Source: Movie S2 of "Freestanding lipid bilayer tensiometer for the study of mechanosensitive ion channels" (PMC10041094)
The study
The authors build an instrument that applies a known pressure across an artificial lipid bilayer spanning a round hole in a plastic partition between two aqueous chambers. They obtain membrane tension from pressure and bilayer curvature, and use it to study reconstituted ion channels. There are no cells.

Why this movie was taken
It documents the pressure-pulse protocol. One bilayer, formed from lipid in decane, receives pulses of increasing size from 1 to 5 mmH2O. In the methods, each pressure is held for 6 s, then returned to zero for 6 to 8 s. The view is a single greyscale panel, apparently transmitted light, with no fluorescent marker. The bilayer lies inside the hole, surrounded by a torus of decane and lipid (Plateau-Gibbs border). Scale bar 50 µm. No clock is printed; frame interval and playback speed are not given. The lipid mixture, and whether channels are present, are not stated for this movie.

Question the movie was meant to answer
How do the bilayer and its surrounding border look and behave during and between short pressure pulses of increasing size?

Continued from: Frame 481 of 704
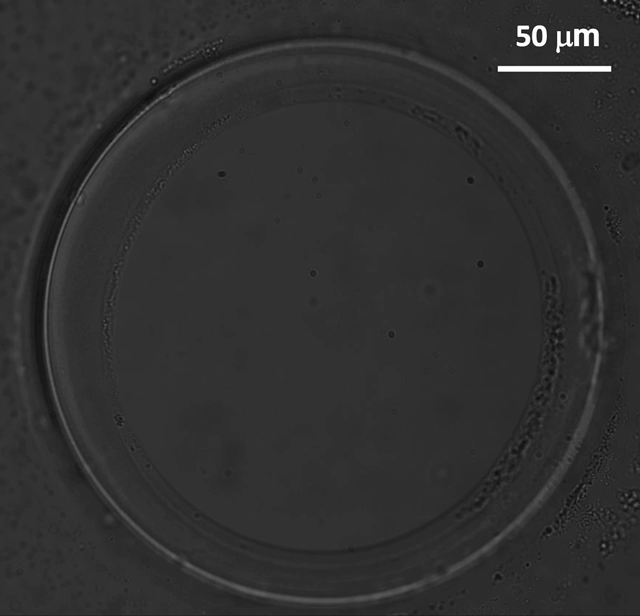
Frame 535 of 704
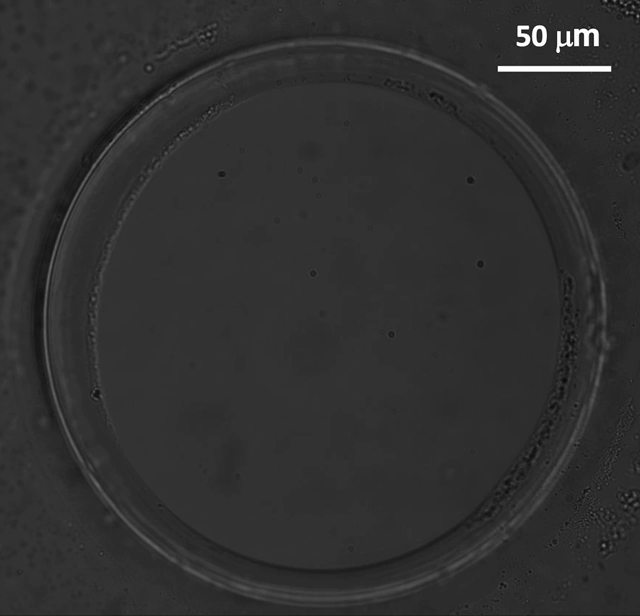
The bilayer spreads outward under the fifth pulse, probably as rim monolayers zip together, and reaches its widest outline yet. Its diameter grows by about 16-17 µm, or 17-18% in projected area, at about 0.13 µm per frame in radius, the fastest of the spreading phases. The creep slows but does not stop. Any true gain must come mostly from border lipid, since stretch alone would rupture a typical phospholipid film.

In about the last ten frames the rim steps outward by a further 2 µm or so, and the rim droplet covers about 7 µm, half its total path of roughly 14 µm. Abrupt steps also ended the earlier pulses, so this is probably the release beginning, although the dense deposits have not yet blurred. Deposits near the hole move outward by several micrometres while distant ones stay put, again suggesting outward flow of the decane-lipid layer.

A free speck drifts about 9 µm sideways and nearly vanishes out of focus before the step, farther than under any earlier pulse, consistent with the deepest cap. Holding 50 Pa across this opening needs at least about 2.6 mN/m. The bilayer remains intact.

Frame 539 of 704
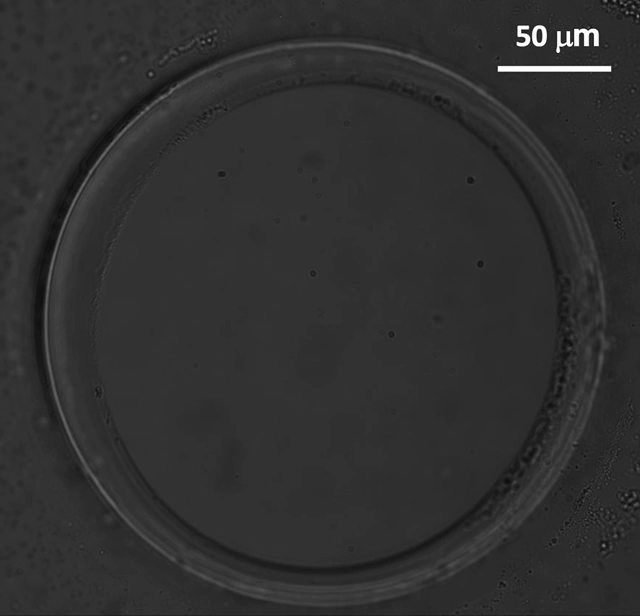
The bilayer is probably completing its return to a flat film as the fifth pressure falls to zero. Within about two frames the dense droplet deposits blur and the rim darkens and broadens, while droplets on the sparsely loaded flank lose contrast, as at the earlier releases. The rim then narrows a little and some of those droplets reappear, so the border is still settling along the viewing axis.

The rim and its marker droplet move inward by about 1 µm, so contraction has already started. The jump outward just before was therefore short-lived. Deposits just outside the hole move about 2-3 µm inward, so flow or flexing at the lip accompanies unloading.

A free speck that had almost vanished out of focus becomes clear again and steps back about 5 µm, while dust and distant deposits do not change; the film, or water beside it, has come back along the viewing axis. The film is intact after the largest pulse. The surplus area of its cap has probably unzipped into the border, since no folds are visible.

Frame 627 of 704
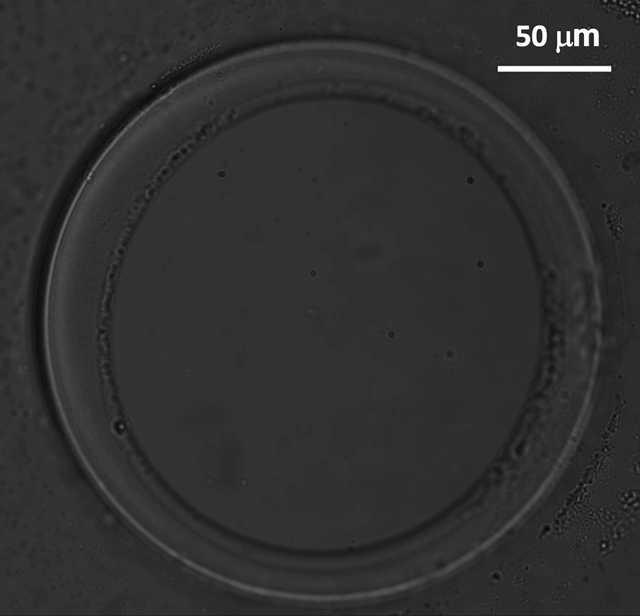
The bilayer is at rest after the fifth pulse, and its border closes in on it, quickly at first and almost settled by about frame 598. The flat outline loses about 14 µm in diameter, or 13% of projected area, the largest contraction of the series, with a decay constant of about 34 frames against 24-31 before. Recovery thus grows with the pulse that precedes it and here takes slightly longer, as expected of a viscous border that has been displaced farther.

The rim droplet slides about 17-18 µm, mostly along the border, and nearby droplets gather into a continuous band. Deposits at the lip move inward by several micrometres while distant ones stay put, again suggesting that decane and lipid flow back in.

A hazy body crosses nearly 50 µm steadily and a smaller speck about 16 µm, probably tracing slow water flow or film flow separate from border relaxation. The speck tracked through the pulses stays in focus. Some 90 frames after the release the rim remains dark and no new spreading has begun, so the five-pulse series has probably ended.

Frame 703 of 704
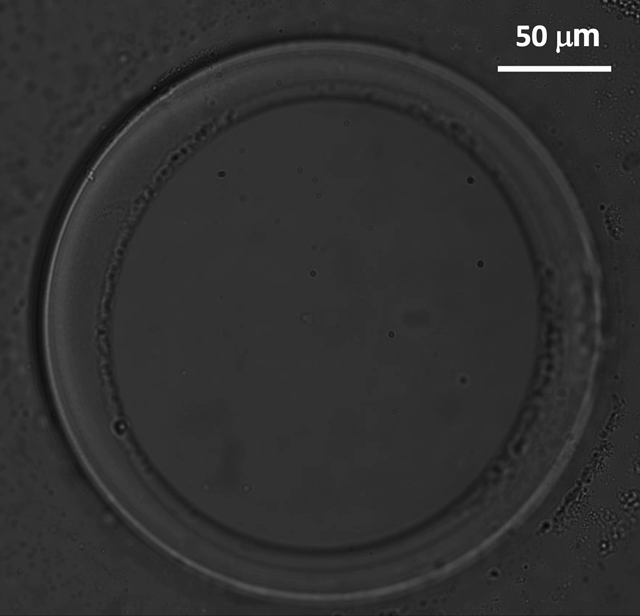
The bilayer has almost settled into a long rest. Some 165 frames after the last abrupt change, its rim remains dark and has crept inward by less than 1 µm on average, and the marker droplet is still, while a droplet cluster elsewhere slides about 4-5 µm along the border, so late, uneven relaxation of the decane-lipid ring continues.

The film's radius is now within about 0.2 µm of its value at the ends of the first three rests. Even the largest pulse has therefore been repaid: the lipid recruited under pressure has gone back to the border, and the film shows no lasting stretch. This fits an area set by the balance of tensions at the rim rather than by a fixed number of lipids. The border itself is changed, with its droplets moved along and gathered into a band on the sparsely loaded flank.

A hazy body drifts about 36 µm and a speck about 13 µm, so slow flow in water or film persists apart from border relaxation. The bilayer ends intact. A face-on view cannot confirm that the pressure is zero.

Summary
A two-leaflet bilayer spans the hole, joined to plastic by a decane-lipid border. Pressure should bow the film; border monolayers can zip together to supply area, and unzip when load ends. The five pulses, inferred from timing and rim motion, run until about frame 27 (already under way at frame 1), then at about 97-151, 221-277, 347-403 and 475-537, followed by a long rest. At about 50-57 frames per pulse and 68-74 per rest, this fits the stated protocol. In the companion movie, too, the outline spreads while pressure is held.

At each visible onset the outline first stepped inward by about 1-1.5 µm in radius. It then spread throughout the pulse, at about 0.04-0.05, 0.07, 0.09, 0.11 and 0.13 µm per frame in radius, and stepped outward at release. Over the noted spreading intervals projected area grew by about 3, 9, 12, 13 and 17-18%. Afterwards it shrank by about 5, 8, 11, 10 and 13-15%, with decay constants of about 24-34 frames, as expected of a viscous border. Vesicles of fixed lipid number bear only a few percent, whereas oil-based films can draw lipid from the Plateau border [PMC9959114], so lipid exchange is likely. The film never ruptured, and its resting radius returned to within about 0.2 µm, except after the fourth rest, which ended about 1 µm wider.

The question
Largely answered for the face-on view. The bilayer stays smooth and intact, with no visible folds. During pulses its rim is thin and pale and creeps outward, faster at larger nominal pressure and without reaching a plateau; during rests the rim is dark and broad and relaxes inward. Contrast switches within two to about ten frames (23-27, 95-97, 149-153, 471-481, 535-539). Deposits far from the hole keep their position and sharpness, so refocusing or stage movement does not explain this; border tilt and flow over the lip remain part of the apparent area change. The film recovers but the border does not fully: by 703 droplets have moved and one flank carries a more continuous band. The movie does not show pressure, curvature or tension, and the outline misses the extra area of a bowed cap.

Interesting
1. One free speck reports the pulses. It slips out of focus during pulses two to five, more each time, and sharpens in every rest, while also stepping sideways at onset and partly back at release (95-539). The film, or water beside it, probably moves farther along the viewing axis with each larger pulse. Fairly sure of the motion, less so that the speck sits on the film; test with membrane-bound beads and a side view.

2. A small body on the hole edge advances along it almost only during pulses, about 50 µm in all, and stands still in rests (1, 149, 279, 471, 703). A second body on the same flank moves the opposite way, mostly during pulses until it also drifts in the last rest. The border may therefore be pushed along the ring away from one point at each pulse, rather than circulating. Moderately sure; track beads in the border with equal repeated pulses.

3. The outline steps inward at onset and outward at release, before the slow creep reverses (95-97, 143-147, 271-275, 471-477, 527-535). Bowing may tilt the border and shift its visible rim, so short-term outline changes are a poor measure of area. Moderate confidence; record pressure, side-view shape and capacitance together.

